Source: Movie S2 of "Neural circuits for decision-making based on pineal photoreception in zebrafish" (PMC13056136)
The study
The authors use calcium imaging, light stimuli and behaviour tests in zebrafish larvae to ask how light detected by the pineal organ is passed on to the brain. They focus on parapinopsin 1 (PP1), a pineal opsin with two stable states: a UV-sensitive inactive state and a visible light-sensitive active state, which light converts into each other.

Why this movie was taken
It tests a light protocol designed around these two states, directly in the PP1 photoreceptor cells. Tg(pp1:GCaMP6s) larvae (wild-type for PP1, 5 to 6 days old) carry the calcium sensor GCaMP6s in PP1-expressing cells of the pineal organ (greyscale, brighter when calcium is higher). Two-photon imaging; the related figure shows a dorsal view. Stimuli are a 405-nm laser (UV) and a 588-nm laser (visible), the latter added while 405 nm stays on; stimuli are repeated. The printed labels "405" and "588" presumably mark when each laser is on. Playback is about 30x real speed (printed); frame interval and scale are not given.

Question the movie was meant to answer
Does calcium in PP1 cells change under 405-nm light, and under added 588-nm light, and if so how and how reproducibly?

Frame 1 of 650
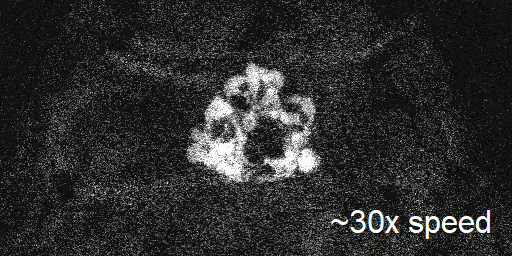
The PP1 photoreceptors of the pineal organ appear to be in their resting, dark-like state, with calcium probably high. No laser label is shown, and GCaMP6s glows in a compact cluster of cells at the midline, against nearly dark surrounding head tissue. The cells crowd around a larger unlabelled space, perhaps the pineal lumen or non-expressing cells; some of the smaller dark centres are probably nuclei, from which GCaMP6s is largely excluded. Brightness differs between cells, but a single frame cannot separate calcium level from sensor expression.

From other work, these are ciliary, vertebrate-type photoreceptors: in darkness, open cation channels keep them depolarized, calcium enters and transmitter is released. UV converts PP1 to its active state, which is thought to act through transducin to lower cGMP, close those channels and reduce calcium. Because active PP1 is stable and does not bleach, visible light can drive it back, so one opsin can give opposite responses to two wavelengths.

The experiment probes this switch. If it works as described, 405 nm should dim the cells, and adding 588 nm should shift the photoequilibrium toward inactive PP1 and restore calcium even while UV continues. Repeats will test whether the opsin can be cycled. This frame serves as the baseline, although the two-photon scan itself might slightly stimulate the cells.

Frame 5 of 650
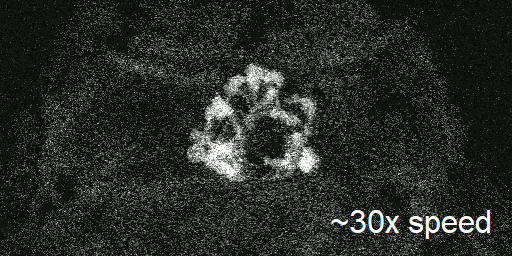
The PP1 photoreceptors appear to lose calcium before any laser label is shown: GCaMP6s fades step by step across nearly the whole cluster, while the cells keep their arrangement and the faint surrounding tissue dims little. The brightest cells remain the brightest, so this looks like a shared decline rather than a few cells switching off.

A likely guess is that the scanning laser is itself a weak light stimulus. Two-photon absorption can excite visual pigments, so starting the scan could activate some PP1, close some of the cGMP-gated channels and reduce calcium entry, while GCaMP6s's slow unbinding of calcium would smooth the fall. Early bleaching of the sensor could look similar, as could a small focus shift, which may contribute where the thin rim along one edge of the unlabelled space fades most. A signal that later recovers would argue against bleaching.

The first frame is therefore not a steady dark baseline; the 405-nm response should be judged against the level just before that light comes on.

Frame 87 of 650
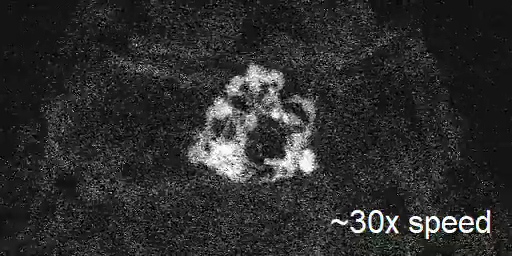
The PP1 photoreceptors lose a little more calcium, then climb back slowly and settle at a fairly steady, moderately high level while no laser label is shown. GCaMP6s falls to about 60% of its opening level above background within the first few frames, then regains ground and ends at about 80%. The same cells stay brightest, and none shows a clear calcium transient of its own, which fits graded signalling with a sustained inward current, as in other vertebrate photoreceptors.

The recovery makes progressive bleaching an unlikely cause of the early fade, but it does not mean that the cells ignore the scan. In two-photon work on these same cells, the 930-nm scan acts as blue-like background light and holds PP1 in an equilibrium between its two states (PMC13094114). Scan onset probably built up some active PP1 and closed channels. Shut-off of active PP1, together with low calcium speeding cGMP synthesis as in rods and cones, then probably reopened some of them.

This plateau is the better baseline for the 405-nm response, with ample calcium left to lose, but it is a scan-adapted level and not true darkness.

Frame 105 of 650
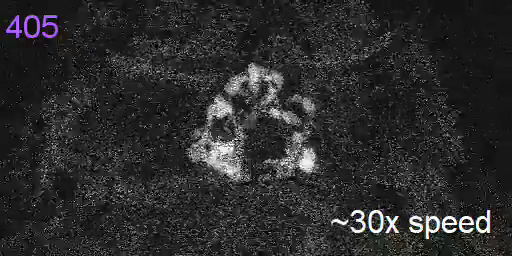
The PP1 photoreceptors begin to lose calcium as 405-nm light comes on, the response predicted if UV switches PP1 to its active state. GCaMP6s holds steady until the label appears, changes little at first, then drops within a few frames across most of the cluster. Surrounding tissue stays about as faint as before, so a general loss of detection is unlikely.

The short lag and graded fall fit a cascade in which active PP1 lowers cGMP, channels close, and calcium is then pumped out and released by the slow sensor. Less transmitter release would probably follow.

The cells bordering the unlabelled space and the thin processes between them fade most, while the brightest cell at one edge barely dims. That cell may have more sensor, near-saturated signal or less PP1 activation. A direct effect of 405 nm on GCaMP6s remains possible; recovery when 588 nm is added, with UV still on, would argue against it.

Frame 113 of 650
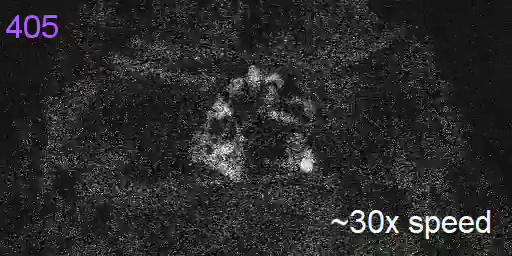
The PP1 photoreceptors keep losing calcium as 405 nm stays on, and the fall now involves essentially the whole cluster. GCaMP6s drops progressively. The large bright group beside the unlabelled space breaks into a dim, patchy signal, and the cells along the opposite rim fade almost to the level of surrounding tissue, which does not dim in parallel.

The brightest edge cell, which barely responded before, now shrinks to a smaller bright core. This makes a lack of PP1 activation there less likely; high sensor content, or a signal near saturation, could have hidden its early decline.

The gradual fall suggests that calcium extrusion continues while UV keeps cGMP low and the channels largely closed, with GCaMP6s's slow unbinding stretching the decay. At ~30x, even these few frames probably span several seconds, so the slope cannot be read as the speed of phototransduction itself. No cell rebounds yet, so adaptation has not visibly offset the response. Photoswitching or bleaching of the sensor by 405 nm is still not excluded.

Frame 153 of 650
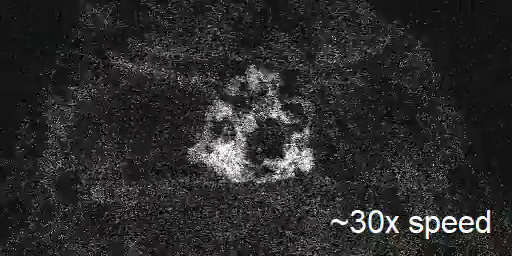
The PP1 photoreceptors reach a calcium low under 405 nm, then recover strongly once the UV ends. GCaMP6s fades further at first and levels off. It then creeps back in the large group and the cells bordering the unlabelled space while the label is still on, whereas the narrow end, rim and edge cell show no such return. It rises sharply across most of the cluster once the label is gone, with no 588 label shown. Permanent sensor bleaching therefore cannot explain the fall, but this movie has not yet excluded reversible photoswitching of GCaMP6s by 405 nm.

The slow partial return probably reflects adaptation, with low calcium boosting cGMP synthesis. The faster rise suggests that channels reopen once UV no longer makes new active PP1. Active PP1 is stable as a pigment, but its signalling can be shut off: in these cells the cone kinase GRK7a speeds recovery after a 405-nm flash (PMC7881645). The scan itself is blue-like light for PP1 (PMC13094114), so it probably also returns some active PP1 to the UV-sensitive form.

The edge cell no longer stands out as neighbours brighten, and the rim has changed shape, so a small focus shift may contribute.

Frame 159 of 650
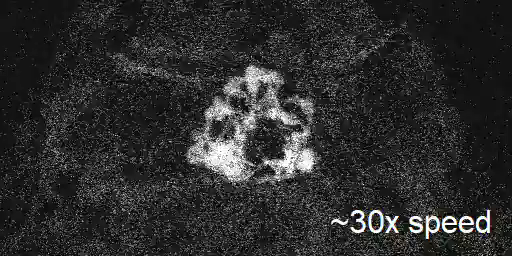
The PP1 photoreceptors continue to regain calcium after the UV, still with no 588-nm label, so added 588-nm light is not needed for this recovery. GCaMP6s rises across the whole cluster, including the cells at its narrow end and along the rim that had lagged behind. Most of the gain comes early, and the rise then slows, as expected if reopened channels bring calcium influx back toward balance with extrusion. Cytoplasm again outlines dark centres that are probably nuclei.

The lagging cells may have had more active PP1 to silence, or simply less sensor. The recovery suggests that signalling by active PP1 is being shut off, that cGMP synthesis is outpacing its breakdown, or both. The cells are not in true darkness, because the blue-like scan light continues and may return some PP1 to its UV-sensitive state. The movie does not show which route dominates. Release of GCaMP6s from a direct 405-nm effect could also contribute.

The edge cell stands out again in its original place, making a lasting focus shift less likely.

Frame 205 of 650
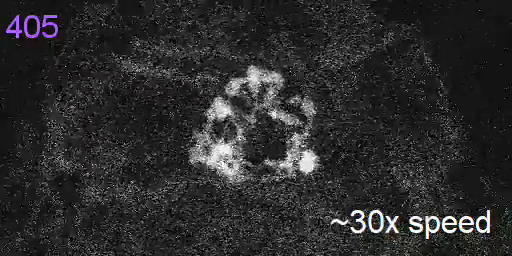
The PP1 photoreceptors hold a high calcium plateau between exposures, then lose calcium again when 405 nm returns, so the UV response is repeatable. GCaMP6s rises a little further after the earlier recovery, to slightly above its level before the first UV, and stays fairly steady, as expected if influx and extrusion have come back into balance. Once the label reappears, the signal drops over a few frames across most of the cluster, most clearly in the large group beside the unlabelled space. The bright edge cell is again largely spared at first, so this difference appears to belong to the cell itself, perhaps through high sensor content or saturation.

The cells evidently regained responsiveness without labelled 588-nm light. A second response does not by itself show that the first exposure's PP1 returned to its UV-sensitive state, because enough inactive PP1 may have been left in reserve. Reversion by the blue-like scan light or fresh pigment could also contribute. A reversible direct effect of 405 nm on GCaMP6s would repeat too, so adding 588 nm remains the key test.

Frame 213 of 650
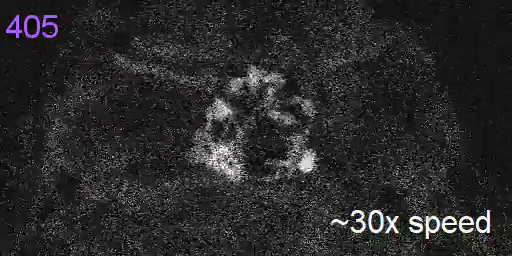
The PP1 photoreceptors continue to lose calcium in the second UV exposure, repeating the course of the first. GCaMP6s falls progressively across the cluster. The thin processes around the unlabelled space and the cells at the narrow end fade clearly, and the large group beside the space loses its bright centre. The faint surrounding tissue does not dim in parallel, and no cell rebounds yet.

The bright edge cell again follows late, its core now slightly smaller and dimmer. That recurring delay supports a signal near the top of the sensor's or display's range over a lack of UV response.

A similar decline after a period in the dark suggests that the cells still had enough UV-sensitive PP1 to close channels again, with extrusion and slow calcium unbinding from GCaMP6s probably shaping the fall. A direct effect of 405 nm on the sensor would repeat as well, and 588 nm has not yet been added to test it.

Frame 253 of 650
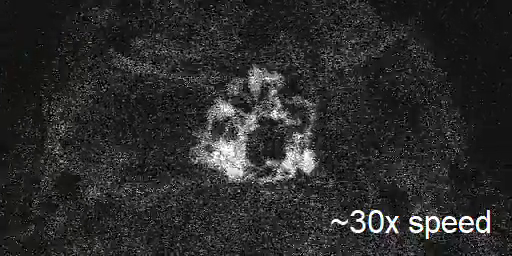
The PP1 photoreceptors reach a second calcium low under 405 nm, stay near it, then regain calcium quickly once the UV ends, again with no 588-nm label. GCaMP6s falls further at first, most completely in the cells at the narrow end and along the rim above the bright edge cell. The large group and the strands bordering the unlabelled space then creep back slightly while UV is still on, a weaker form of the return seen in the first exposure. The same cells do this both times, which fits adaptation better than chance focus changes.

The bright edge cell now loses its core and dims to about its neighbours' level, so it does respond to UV; saturation probably hid its early decline.

The rebound across nearly the whole cluster, tied to UV offset in both cycles, suggests that keeping calcium low requires continuing UV. Stable active PP1 may be silenced by phosphorylation and arrestin, or reverted by the scan light. A reversible 405-nm effect on GCaMP6s would also end with the light, so 588 nm added during UV remains the decisive test.

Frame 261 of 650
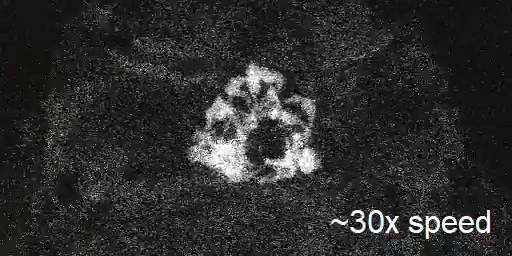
The PP1 photoreceptors refill with calcium after the second UV exposure, much as they did after the first, and again with no 588-nm label. GCaMP6s strengthens across the whole cluster. Much of the gain comes early, with a slower rise afterwards as the cells at the narrow end and along the thin rim fill in and outline their dark centres, probably nuclei. The faint surrounding tissue does not brighten in parallel.

Channels are probably reopening as cGMP is rebuilt, and the rise slows as calcium influx nears balance with extrusion. Transmitter release would be expected to resume.

The bright edge cell, last to dim in UV, is among the first back to a strong signal. Late loss and early return are what high sensor content or near-saturation would produce, without needing a different opsin response.

The repeat makes drift an unlikely cause, but a reversible 405-nm effect on the sensor remains untested.

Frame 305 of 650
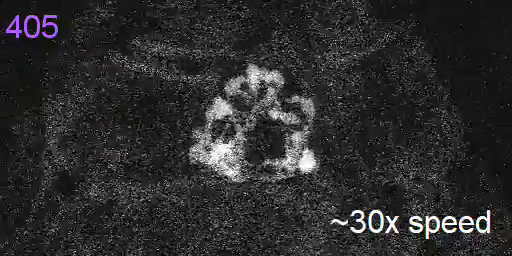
The PP1 photoreceptors hold their refilled calcium level through the second interval without UV, then begin a third decline as 405 nm returns. GCaMP6s stays nearly steady across the cluster until the UV label appears. It then falls within a few frames, most clearly in the large group beside the unlabelled space and in the thin processes bordering that space. The edge cell again keeps its bright core at this early stage, as a near-saturated signal would.

The plateau shows no step down after two UV exposures; it even lies slightly above the level before the first one. If stable active PP1 were building up and still signalling, more channels should stay closed and resting calcium should sink. Active PP1 is therefore probably being silenced, or reverted by the continuing scan light, between exposures, or adaptation is compensating for it. The renewed fall also implies, if PP1 drives it, that UV-sensitive pigment is not exhausted. A direct 405-nm effect on the sensor would repeat as well, and 588 nm has still not been shown.

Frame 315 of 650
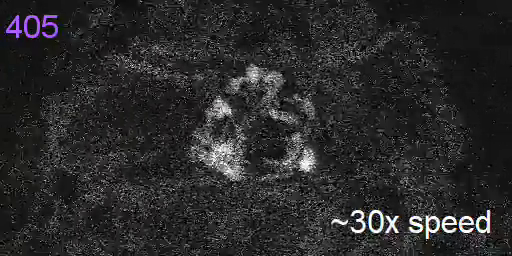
The PP1 photoreceptors go on losing calcium in the third UV exposure, following much the same course as in the first two. GCaMP6s falls steadily across the cluster. The large group beside the unlabelled space loses its bright centre and becomes patchy, and the narrow-end cells and thin rim fade further, while the faint surrounding tissue does not dim in parallel. The bright edge cell again follows late, its core shrinking most toward the end of the interval.

Cells differ in how fast they lose calcium, and thinness alone does not explain it: the bulky large group has nearly completed its fall, while the thin rim is only about two-thirds of the way. Local differences in active PP1, calcium extrusion or sensor load could set the pace.

The fall is spread over many frames, as expected when calcium drains after channels close. A direct 405-nm effect on GCaMP6s might be more abrupt, but it could also build up with light dose, so this movie has not yet excluded it. No cell rebounds yet, and 588 nm is still absent.

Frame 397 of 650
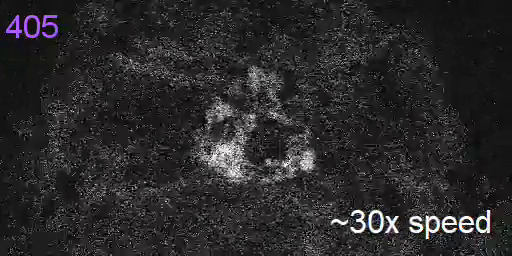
The PP1 photoreceptors fall to a third calcium low, then stay below their unstimulated level as UV continues well past the length of either earlier exposure. GCaMP6s drops further early on: the narrow-end cells fade, the edge cell loses its bright core, and the rim above it sinks nearly to background. A slow, partial return follows in the large group beside the unlabelled space, the strands bordering that space and, more weakly, the narrow end. The rim stays dim. Across the cluster, the signal above background creeps from about a third to about two-fifths of its level before UV.

The lack of a sharp rebound strengthens the view that the earlier ones were triggered by UV offset, not by elapsed time. Under steady UV, new PP1 activation probably offsets shut-off, while low calcium boosts cGMP synthesis and reopens a few channels. The creep favours the same cells as in the earlier exposures, so it looks like a property of those cells, although a slight focus shift may still contribute.

With calcium low and fairly stable, added 588 nm now has a clear baseline to act on.

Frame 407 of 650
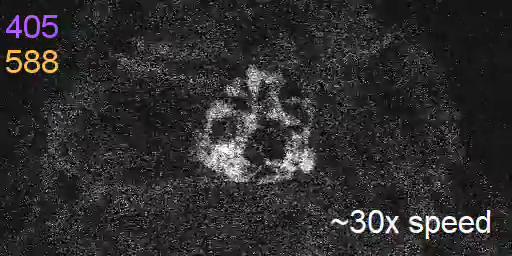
The PP1 photoreceptors regain calcium as 588-nm light is added while 405 nm stays on, the opposite response predicted for a two-state opsin. GCaMP6s brightens in the large group beside the unlabelled space about when the label appears. Over the next few frames the narrow-end cells strengthen, and the rim above the edge cell, nearly lost under UV alone, reappears around its dark centre.

Visible light probably drives active PP1 back to its inactive form faster than UV remakes it, so cGMP rises, channels reopen and calcium enters. The earlier creep was slower and left the rim dim, so adaptation alone is unlikely. Surrounding tissue gains only one to two grey levels while the cluster gains about eleven and keeps climbing, so stray 588-nm light reaching the detector can explain little of the rise.

Recovery with UV still on makes a direct 405-nm effect on GCaMP6s much less likely, since the sensor absorbs little at 588 nm. The rim's return also weakens my focus-shift suggestion. Repeats are still needed.

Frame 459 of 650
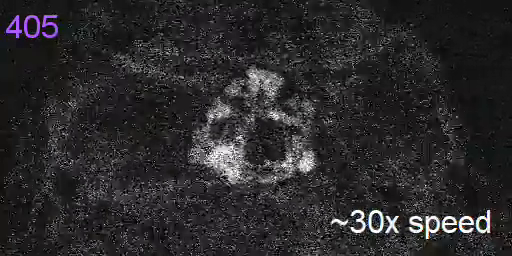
The PP1 photoreceptors refill part of their calcium and hold it while 588 nm accompanies 405 nm, then begin losing it again once 588 nm is withdrawn and UV continues. GCaMP6s gains most early, including in the narrow-end cells and rim, then stays roughly level with at most a slight sag. The plateau reaches only about 70% of the level before UV, above background, with the rim and the edge cell's core clearly short of full recovery. After the 588 label goes, the narrow end and the large group dim within a few frames, while the rim has not yet followed and the edge cell still shows a bright core.

The plateau probably reflects a photoequilibrium: both lasers keep converting PP1, so less of it is active than under UV alone, but enough remains to hold some channels closed. Without visible light, UV rebuilds the active pool and more channels close.

Because calcium falls under continuing 405 nm, adaptation alone cannot explain the preceding recovery, and the case against a direct 405-nm sensor effect strengthens. Elsewhere, PP1-deficient larvae carrying the sensor in these cells responded to neither UV nor visible light (PMC13094114), which argues against both a sensor artefact and another visible-sensitive opsin.

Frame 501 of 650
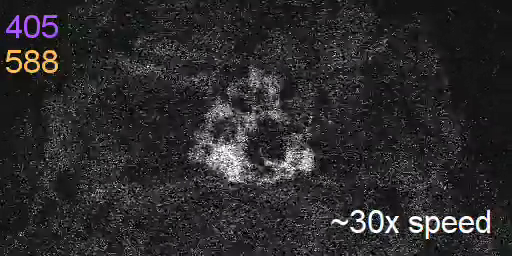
The PP1 photoreceptors lose calcium again under UV alone, level off, and perhaps begin to recover as 588-nm light returns with 405 nm still on. GCaMP6s drops most in the first half of the interval. The narrow-end cells thin out, the rim above the edge cell follows later but fades nearly to background, and the edge cell loses its compact bright core. The large group beside the unlabelled space dims less and then brightens slightly before the 588 label appears, which again looks like adaptation: low calcium boosts cGMP synthesis and reopens some channels.

This second fall without an interval free of UV suggests that visible light had left enough PP1 in its UV-sensitive form to be activated again, as a photoreversible pigment should.

With 588 nm back, the narrow-end cells strengthen slightly around their dark centres, but the rim stays dim. PP1 may already be reverting while cGMP and calcium lag behind. This rise is too small, and too mixed with the earlier creep, to count yet as a repeat of the 588-nm response.

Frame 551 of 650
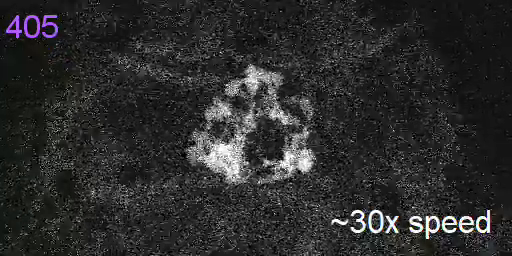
The PP1 photoreceptors refill with calcium a second time as 588 nm continues alongside 405 nm, so the small rise I hesitated over was probably the start of a true repeat. GCaMP6s gains most early: the narrow-end cells fill in around their dark centres, the rim above the edge cell reappears, and the edge cell brightens. The signal then stays roughly level, at much the same partial plateau as in the first 588-nm addition, until 588 nm is withdrawn. By the current frame the rim looks patchier, but no clear fall has begun, as expected from the usual lag.

Repeated recovery under continuous UV suggests visible light keeps regenerating UV-sensitive PP1, without needing fresh pigment. A conventional visible-sensitive ciliary opsin would be expected to lower calcium. Parietopsin, a green-sensitive opsin co-expressed with PP1 in the zebrafish pineal, depolarizes photoreceptors and could in principle raise it, but PP1-deficient larvae show no response to visible light (PMC13094114), so reversal of PP1 is the better explanation.

Adding light here raises calcium, so the cells are not simply reporting total intensity; they seem to follow the balance of UV and visible light. Work on PP1 elsewhere describes this as single-opsin colour opponency.

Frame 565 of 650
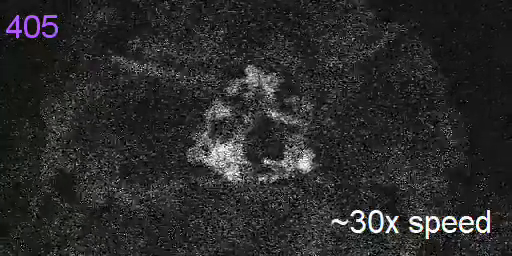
The PP1 photoreceptors lose calcium a second time after 588 nm is withdrawn and 405 nm continues, so this half of the switch repeats too. GCaMP6s barely changes at first, then falls within a few frames across most of the cluster and more slowly after that. The large group beside the unlabelled space becomes patchy, the narrow-end cells and the strands bordering that space thin out, and the rim above the edge cell sinks toward background. The edge cell again keeps its bright core, now somewhat dimmer.

The cells are thus responding to less total light as if light had been turned on. A conventional visible-sensitive opsin losing its stimulus should let channels reopen and raise calcium. More probably, visible light no longer returns PP1 to its inactive form, so UV rebuilds the active pool, cGMP falls and channels close. The lag fits that cascade plus calcium extrusion and slow GCaMP6s unbinding; stray 588-nm light reaching the detector would have vanished at once.

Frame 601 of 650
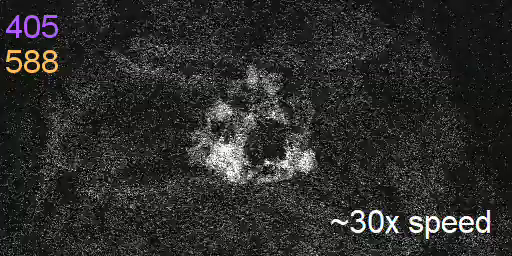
The PP1 photoreceptors reach another calcium low under 405 nm alone, then begin a partial return before 588 nm is shown again. GCaMP6s falls further early in the interval: the narrow-end cells thin out, the strands bordering the unlabelled space weaken, and the rim above the edge cell sinks almost to background. The large group beside the space then levels off and brightens somewhat while UV is still the only labelled light, and the rim stays dim.

This creep has now appeared in each long UV exposure, which supports adaptation: low calcium probably relieves its brake on cGMP synthesis, so some channels reopen although UV keeps PP1 active. The rim cells may adapt less, or may hold too little sensor for a small rise to show.

As the 588 label returns, the large group is slightly brighter, but image texture also changes across the surrounding tissue. A third PP1 reversal therefore cannot be claimed yet; refilling of the rim and narrow end would be the clearer sign.

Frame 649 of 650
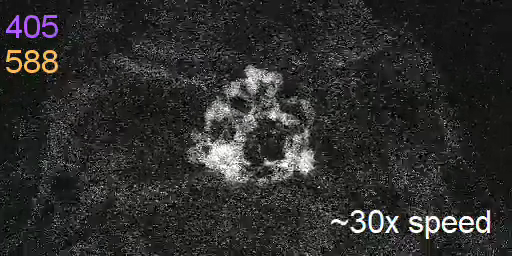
The PP1 photoreceptors refill with calcium a third time as 588 nm accompanies 405 nm, supplying the repeat I could not yet claim. The large group and the edge cell brighten first, the narrow-end cells fill in around their dark centres soon after, and the rim above the edge cell reappears a little later. GCaMP6s then stays roughly level across the cluster to the end. Surrounding tissue barely brightens, so this is more than the earlier change in image texture.

Visible light has probably again lowered the active share of PP1, letting cGMP rise and channels reopen. The plateau once more stops at about 70% of the level before UV, above background, and lower still in the rim. It matches the two earlier plateaus, so it looks like a stable photoequilibrium that leaves some PP1 active; steady bleaching would have lowered each plateau in turn.

The movie thus answers its question: calcium falls repeatedly under 405 nm and recovers partly in all three 588-nm additions. The movie cannot itself show that PP1 is required, but elsewhere PP1-deficient larvae responded to neither wavelength (PMC13094114). How much of the recovery after UV alone comes from shut-off of active PP1, and how much from scan light reverting it, remains open.

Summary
PP1 photoreceptors probably keep cation channels open when unstimulated, so calcium stays high. UV activates PP1, which is thought to lower cGMP and close channels; visible light returns active PP1 to its UV-sensitive form. The cells are never in full darkness here, because the two-photon scan acts on PP1 as blue-like background light (PMC13094114).

After an early dip to about 60% of the opening signal (by frame 11) and a slow partial recovery, the cells held high calcium until 405 nm appeared. GCaMP6s fell across the whole cluster in two short exposures (about frames 100–150 and 200–250) to roughly a quarter to a third of the level before UV, above background. It rebounded fully after each, without 588 nm. A third UV exposure began around 300 and continued to the end. Calcium fell, crept up slightly, and rose further, but only to about 70%, when 588 nm was added (about 400–450). It fell again when 588 nm was withdrawn, and the cycle repeated: recovery from 500, loss from 550, recovery from 600. Adding visible light thus raised calcium and removing it lowered calcium, the reverse of what total intensity would predict. Frame interval is unknown, so real durations cannot be given.

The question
Yes: calcium changes in both conditions. It falls in all three UV exposures that follow an unstimulated period and in both returns to UV alone. It recovers partly in all three 588-nm additions, to closely matching plateaus (about 68%, 72% and 72% of the level before UV), while surrounding tissue changes by only about one grey level. The direction and repeatability are clear within this one cluster; variation between larvae is not shown. The movie alone does not prove that PP1 is required. Elsewhere, PP1-deficient larvae responded to neither UV nor visible light (PMC13094114), which argues against a direct 405-nm effect on the sensor and against a second opsin such as parietopsin driving the rise.

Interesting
1. Under both lasers calcium stops well short of its unstimulated level, least complete in the rim (about half). Some PP1 probably stays active at photoequilibrium, so calcium could encode the UV-to-visible ratio. The shortfall is clear and the three plateaus do not decline, which makes progressive bleaching unlikely, but the movie ends with both lasers on, so the original level is never rechecked. Measure graded ratios in randomized order and end with a period without UV.

2. Calcium recovers fully after UV without 588 nm (frames 153, 261), although active PP1 is stable. The kinase GRK7a speeds recovery in these cells (PMC7881645), and the arrestins Arr3a and Sagb end responses to weak and strong light (PMC13094114); scan light may also revert PP1. The recovery is clear; the shares are a guess. Vary scan power, or sample sparsely, in larvae with and without GRK7a.

3. Calcium creeps up during UV in the large group and the cells bordering the unlabelled space, strongly in the first and third exposures and weakly later, while the rim stays dim. Low calcium may speed cGMP synthesis. I am fairly sure of the creep, because the same cells repeat it, but less of its cause. Disrupt the guanylyl cyclase activators (GCAPs), and image volumes with a calcium-insensitive reference to exclude focus changes.

